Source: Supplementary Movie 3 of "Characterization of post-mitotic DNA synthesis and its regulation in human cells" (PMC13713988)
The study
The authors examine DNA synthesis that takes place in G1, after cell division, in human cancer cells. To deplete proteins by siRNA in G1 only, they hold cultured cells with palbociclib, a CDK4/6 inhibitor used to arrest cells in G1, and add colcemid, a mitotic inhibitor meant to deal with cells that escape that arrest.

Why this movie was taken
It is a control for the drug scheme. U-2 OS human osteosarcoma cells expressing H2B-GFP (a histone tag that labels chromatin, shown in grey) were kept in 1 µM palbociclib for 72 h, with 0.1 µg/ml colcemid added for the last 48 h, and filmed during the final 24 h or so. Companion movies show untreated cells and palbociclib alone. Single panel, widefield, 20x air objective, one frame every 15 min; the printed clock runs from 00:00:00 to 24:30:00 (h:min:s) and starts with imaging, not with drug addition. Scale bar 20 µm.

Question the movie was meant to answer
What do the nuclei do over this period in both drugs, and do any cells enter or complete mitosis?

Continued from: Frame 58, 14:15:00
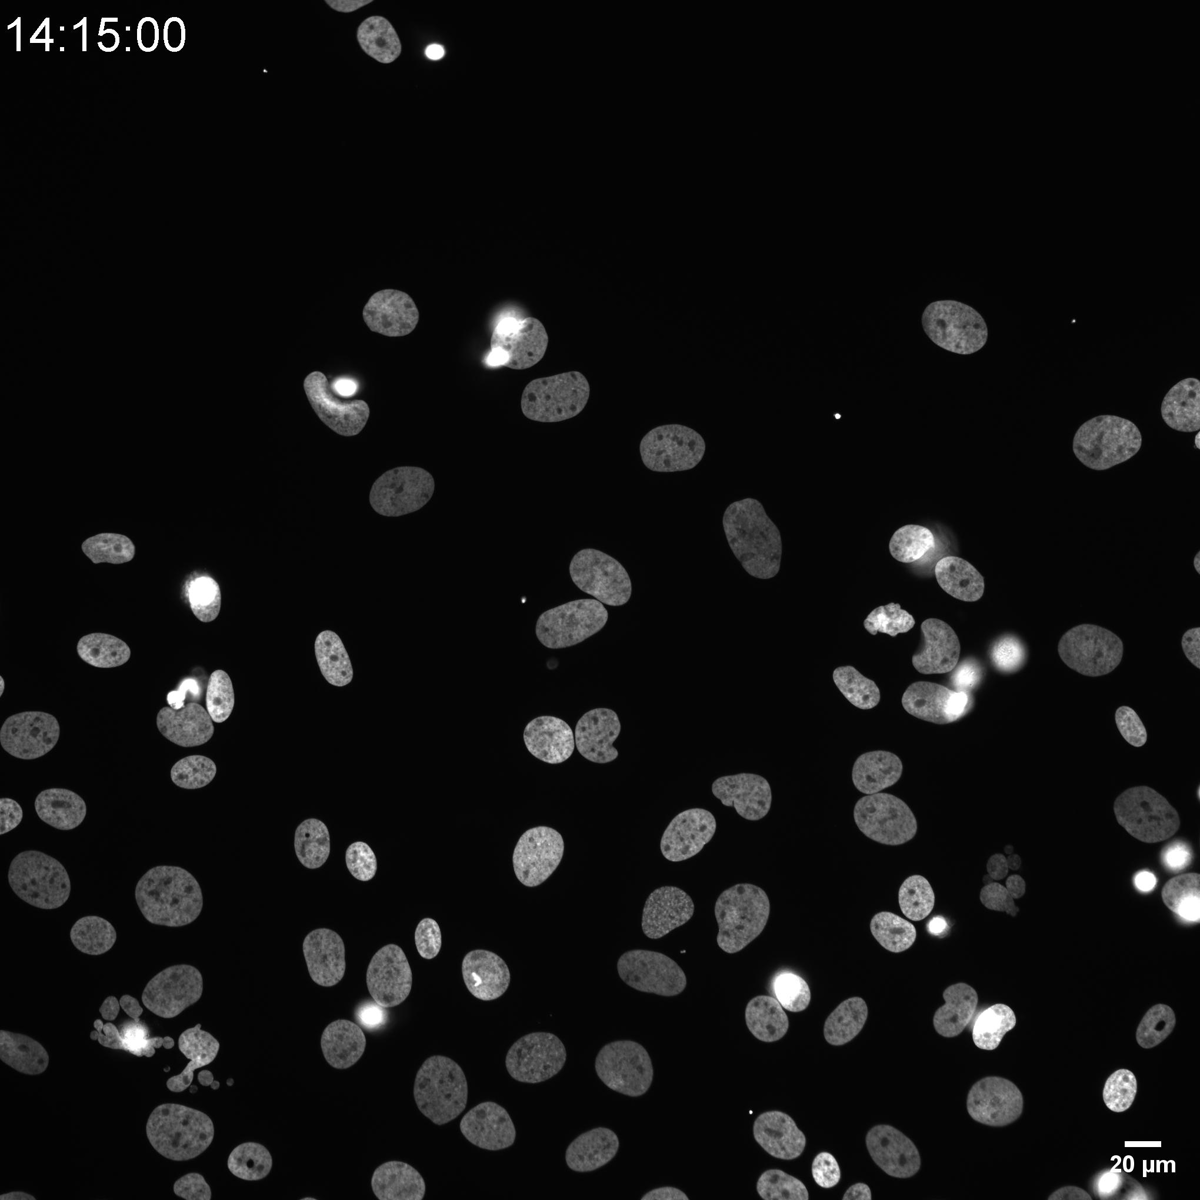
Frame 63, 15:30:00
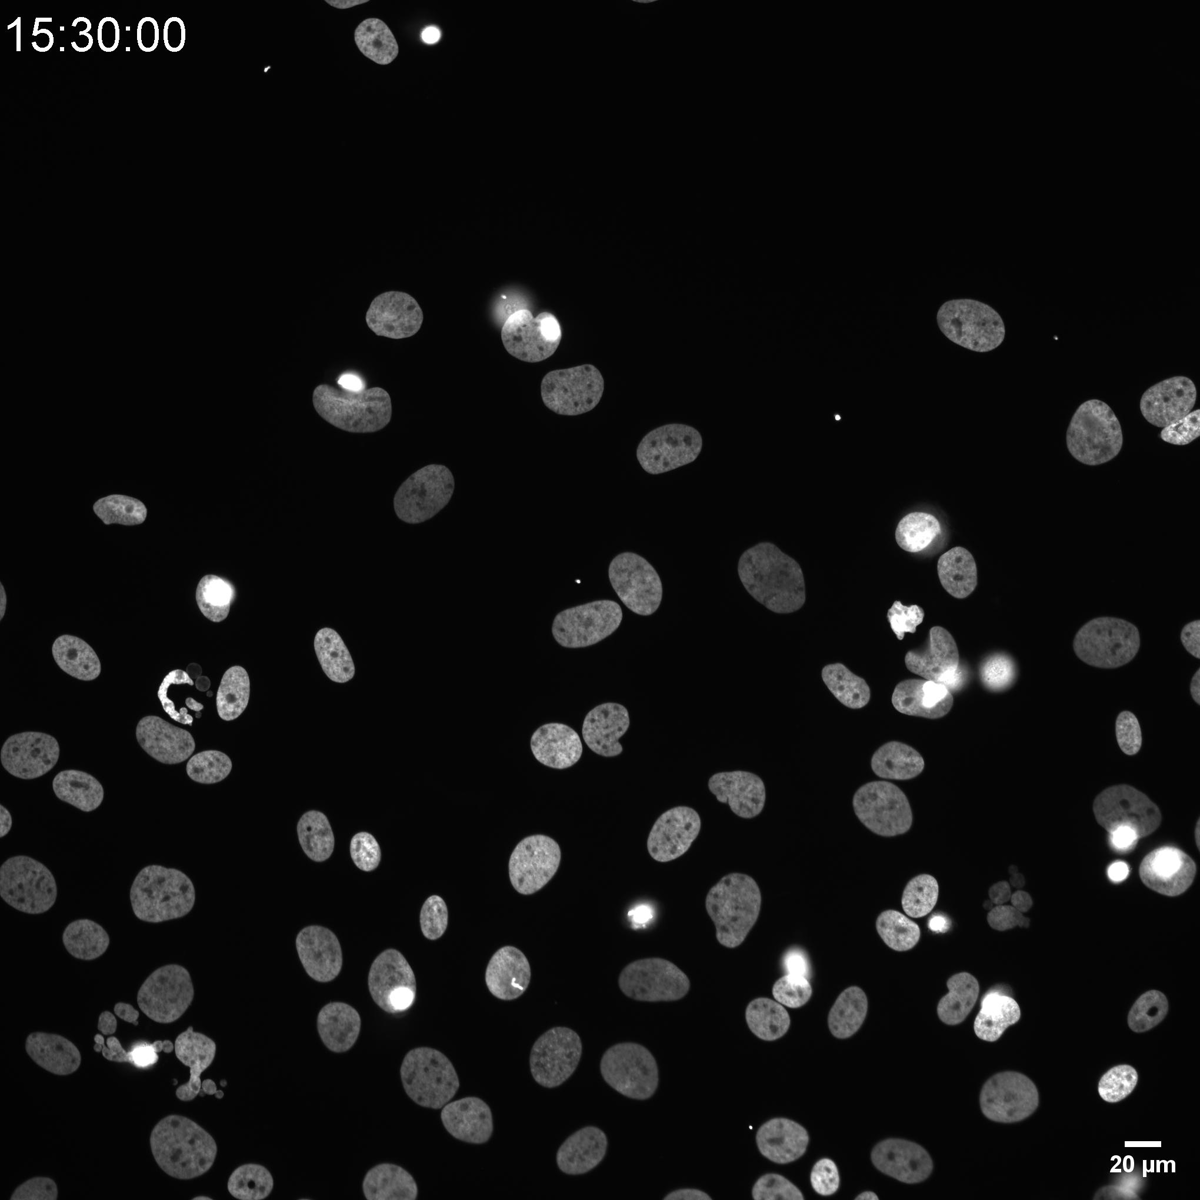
The cell I flagged as a possible fourth escapee has now left the G1 block and entered mitosis: its lower-central nucleus turns coarsely speckled by 14:30, is a ragged, bright chromosome clump by 14:45, and is compact and blurred from 15:00, with no sister separation. The second escapee remains condensed about 8 h 45 min after entry, while its neighbour's crescent nucleus broadens as the mass shifts to its edge, so that deformation is at least partly reversible.

The third escapee has now most likely slipped out of mitosis undivided, about 6 h 15 min after entry. By 14:30 its chromatin opens into an in-focus, C-shaped nucleus with dark gaps, and it keeps that form to 15:30 among several small, rounded, dimmer bodies that look like micronuclei. Chromosomes scattered while the cell was stretched could have been wrapped separately as the nuclear envelope re-formed. Its brightness leaves slow death possible.

The lumpy central-right mass shrinks and becomes more jagged and brighter, which weakens slippage there and favours contraction or death. No cell divides.

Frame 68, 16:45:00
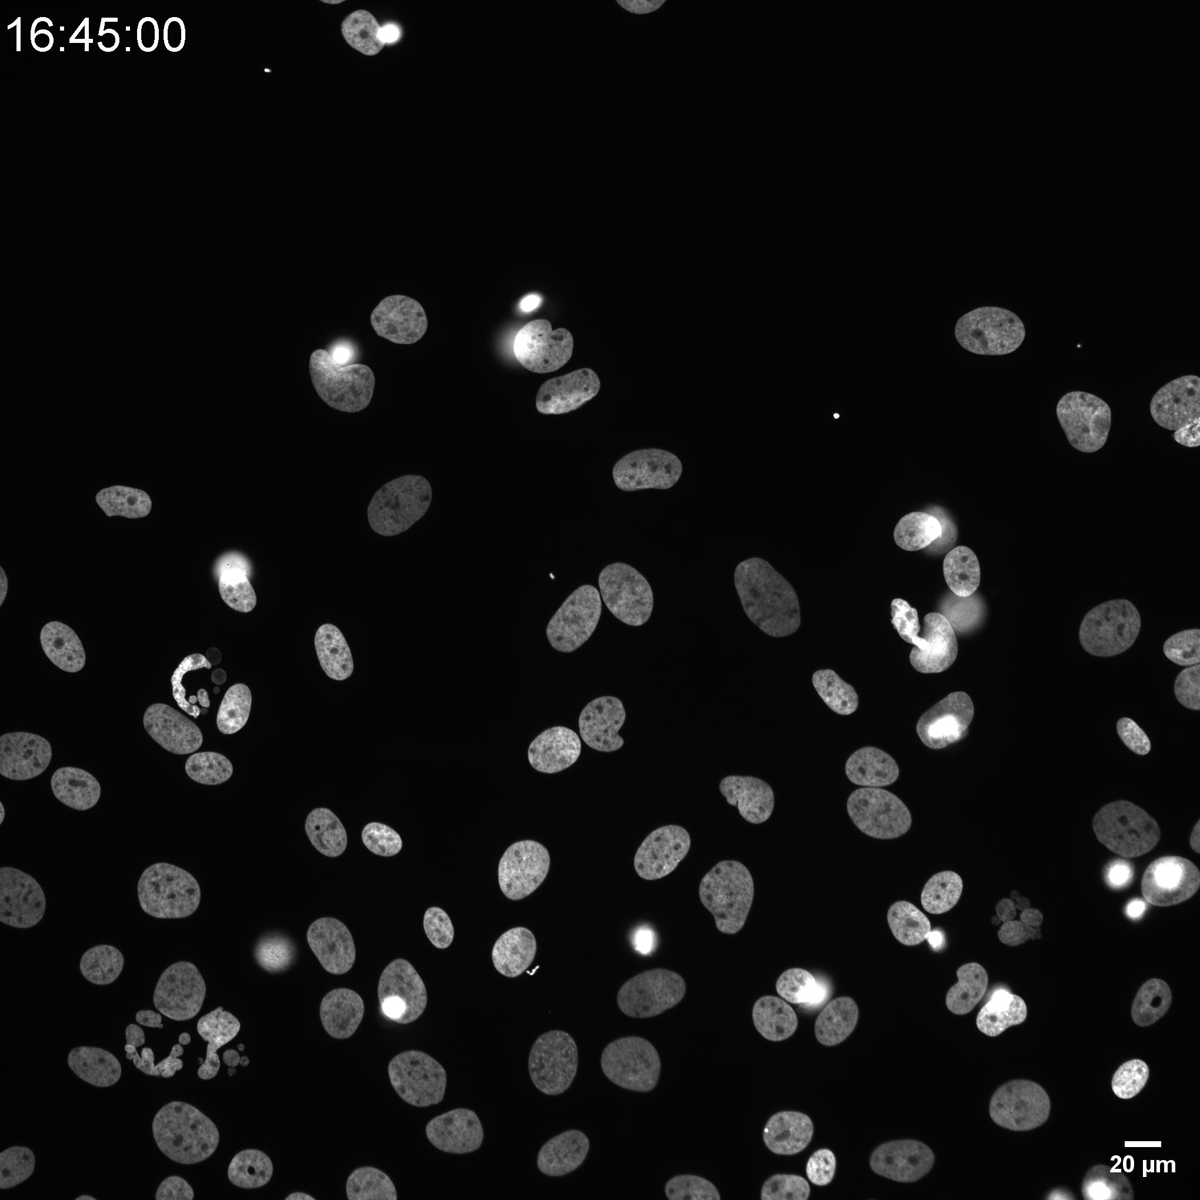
The two-drug block holds: no further nucleus visibly breaks down into mitosis, and no cell divides. The second escapee is still condensed about 10 h after entry, and the fourth about 2 h. Colcemid is therefore probably keeping the spindle checkpoint active in both, although blur hides chromosome alignment. One lower-central nucleus looks finely granular, but this alone does not establish prophase.

At lower left, the bright core slides across the micronucleated cell and leaves it by 16:45, exposing a string of smooth, textured micronuclei. The core was thus a separate body, probably a rounded or dead cell, and slippage becomes the stronger explanation for the micronuclei. A blurred body newly visible nearby may be the same one, now detached.

The jagged central-right mass elongates, shows mottled chromatin and reaches a narrow arm onto its neighbour's nucleus. Continued remodelling makes simple terminal collapse less likely, without proving slippage. The third escapee keeps its C-shaped nucleus and micronuclei more than 2 h after they formed, as expected of a slipped cell rather than rapid apoptotic breakup.

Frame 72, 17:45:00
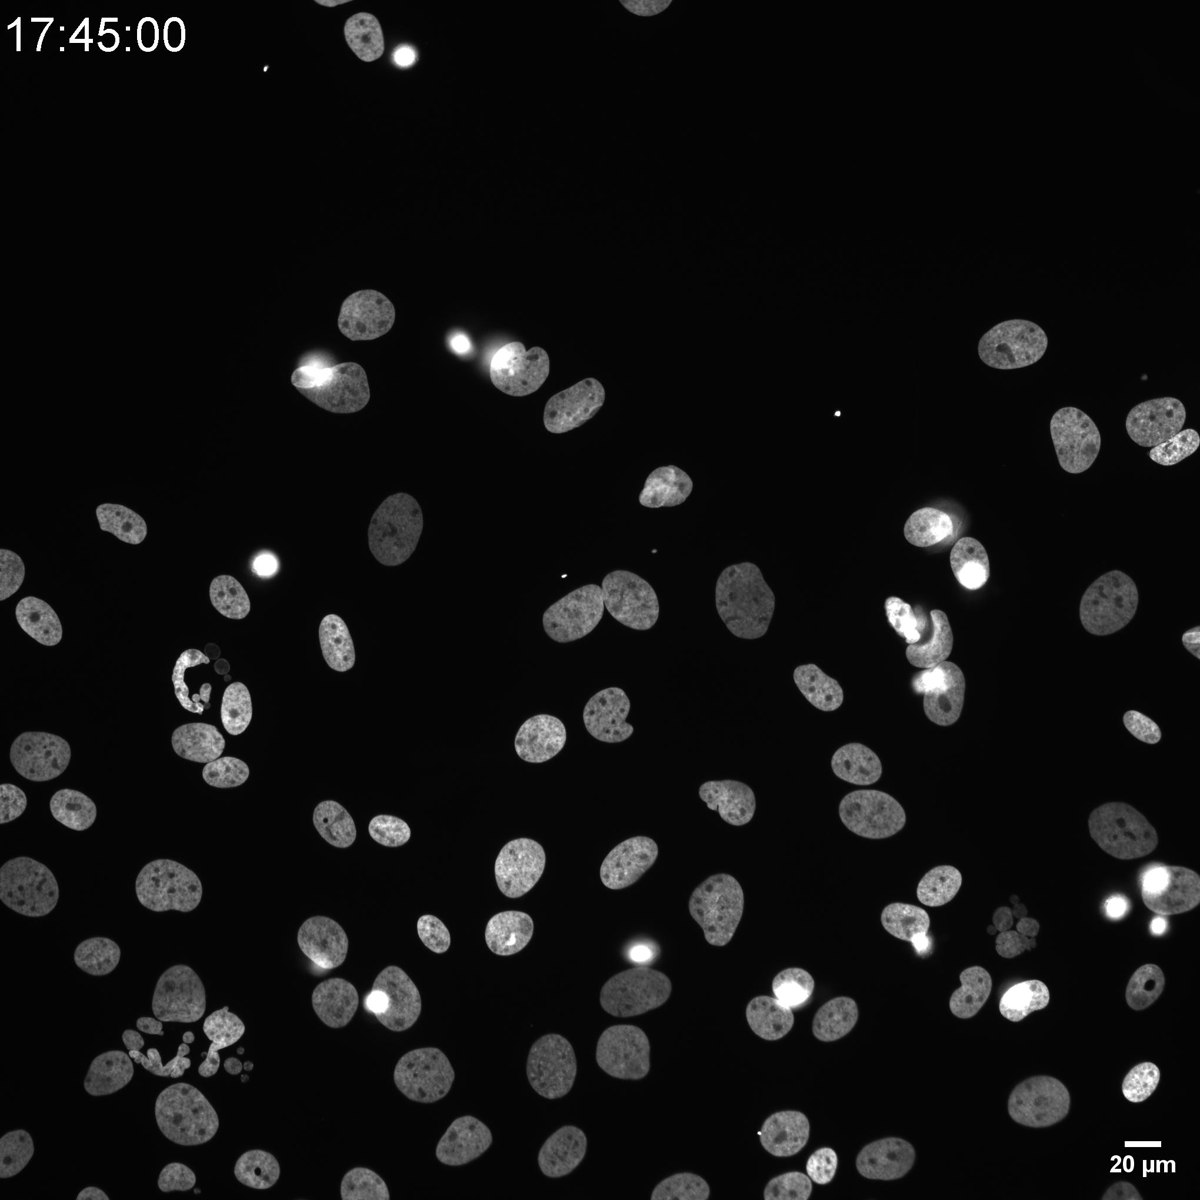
No cell visibly enters or completes mitosis in this hour. The second escapee stays condensed about 11 h after entry, and the fourth about 3 h. The second now overlaps one end of its neighbour, whose notch has largely opened into an oval, so that deformation is reversible. The lower-central nucleus that looked finely granular has not progressed, weakening prophase there.

One upper-central nucleus contracts abruptly, keeping its oval shape until 17:30 and becoming smaller, brighter and folded by 17:45. With no granular stage beforehand, sudden retraction of the cell body, probably driven by actomyosin, fits better than mitotic entry; early death remains possible.

Beside the jagged central-right mass, the neighbour's nucleus bends into a thin crescent, suggesting local pressure. The diffuse disc near them becomes a compact bright body by 17:00, then moves over another nucleus. Its diffuseness was therefore mostly defocus in a loose, rounded cell, not chromatin decondensing. The C-shaped chromatin and micronucleated groups persist.

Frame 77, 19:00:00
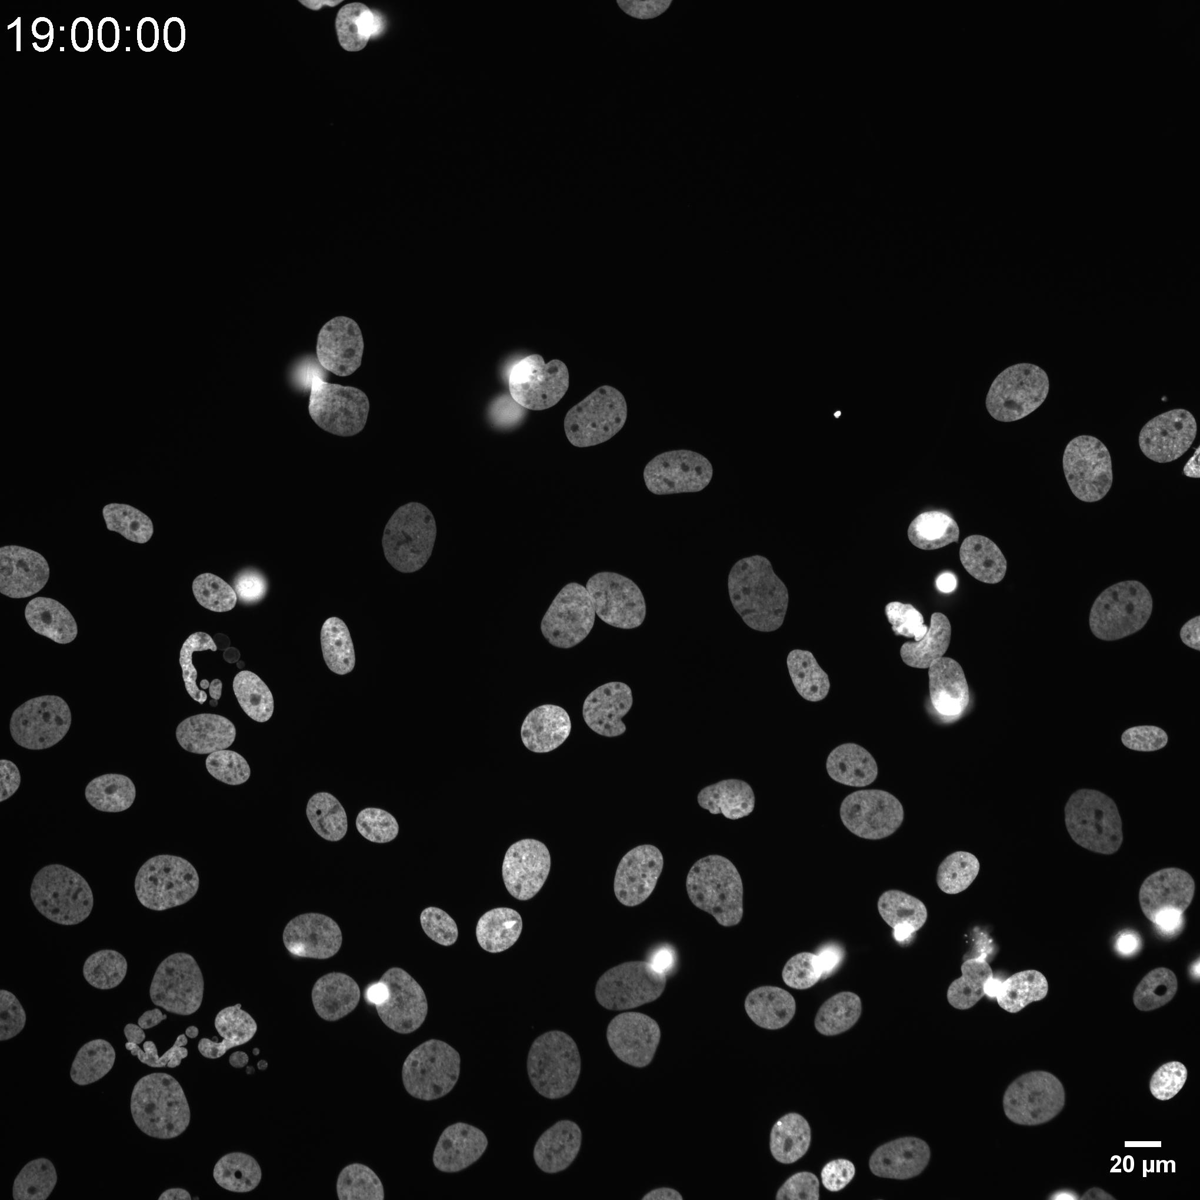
The micronucleated cell at far right is now dying, about 11 h after its probable slippage. Its dim, smooth micronuclei are intact at 18:00, draw together and brighten by 18:15, and break into small, bright specks and clumps by 18:30, leaving debris among its neighbours at 19:00. This rapid shrinkage and fragmentation fits apoptosis, which delayed mitosis and DNA damage in ruptured micronuclei can promote, though neither trigger is visible here. The brightest clump beside it is probably a separate body that slid off an adjacent nucleus. The other micronucleated group and the C-shaped chromatin persist, so fates after slippage differ.

The upper-central nucleus that contracted re-spreads by 18:15 and becomes a smooth oval, which rules against early death and mitotic entry.

No attached nucleus enters mitosis and no cell divides. The second escapee remains unseparated about 12 h 15 min after entry, although its chromatin blurs further at 19:00, probably lifting out of focus.

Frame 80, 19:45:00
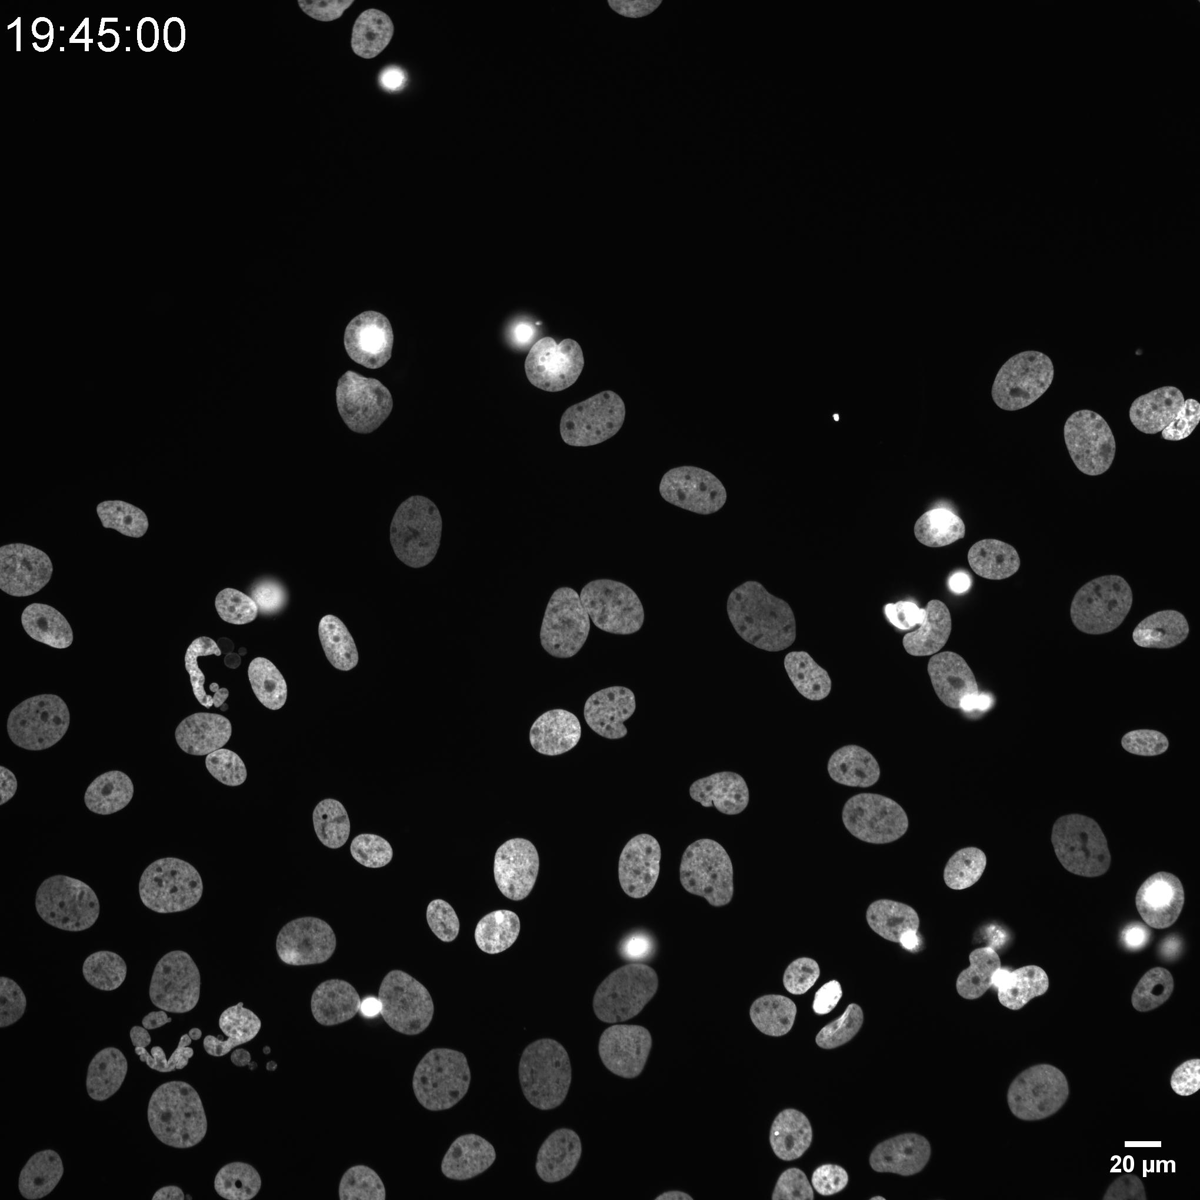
The block still lets no cell divide, and no attached nucleus enters mitosis in these 45 minutes. The second escapee is still condensed about 13 h after entry. Its blurred chromatin sharpens by 19:15 and moves onto the upper neighbour's nucleus, so the extra blur at 19:00 was a change of height, not decondensation.

At lower right, a blurred bright body that had hovered above three nuclei comes into focus by 19:15 as a small, smooth oval among them, and one neighbour's nucleus bends into a bean shape facing it, probably under pressure. The body is most likely the first escapee, which wandered from the group just above, so it has stayed condensed for about 16 h. By 19:45 the oval is slightly wider, with mottled edges. A cell settling back down after mitotic slippage would do this, though a contracting, dying one is not excluded yet.

The jagged central-right mass shrinks into brighter, sharp-edged lumps as its neighbour's crescent nucleus broadens. Renewed compaction favours dying chromatin over slippage, though this mass has re-expanded before.

The apoptotic specks at far right gather into a smaller remnant. The third escapee's C-shaped nucleus and the lower-left micronuclei persist.

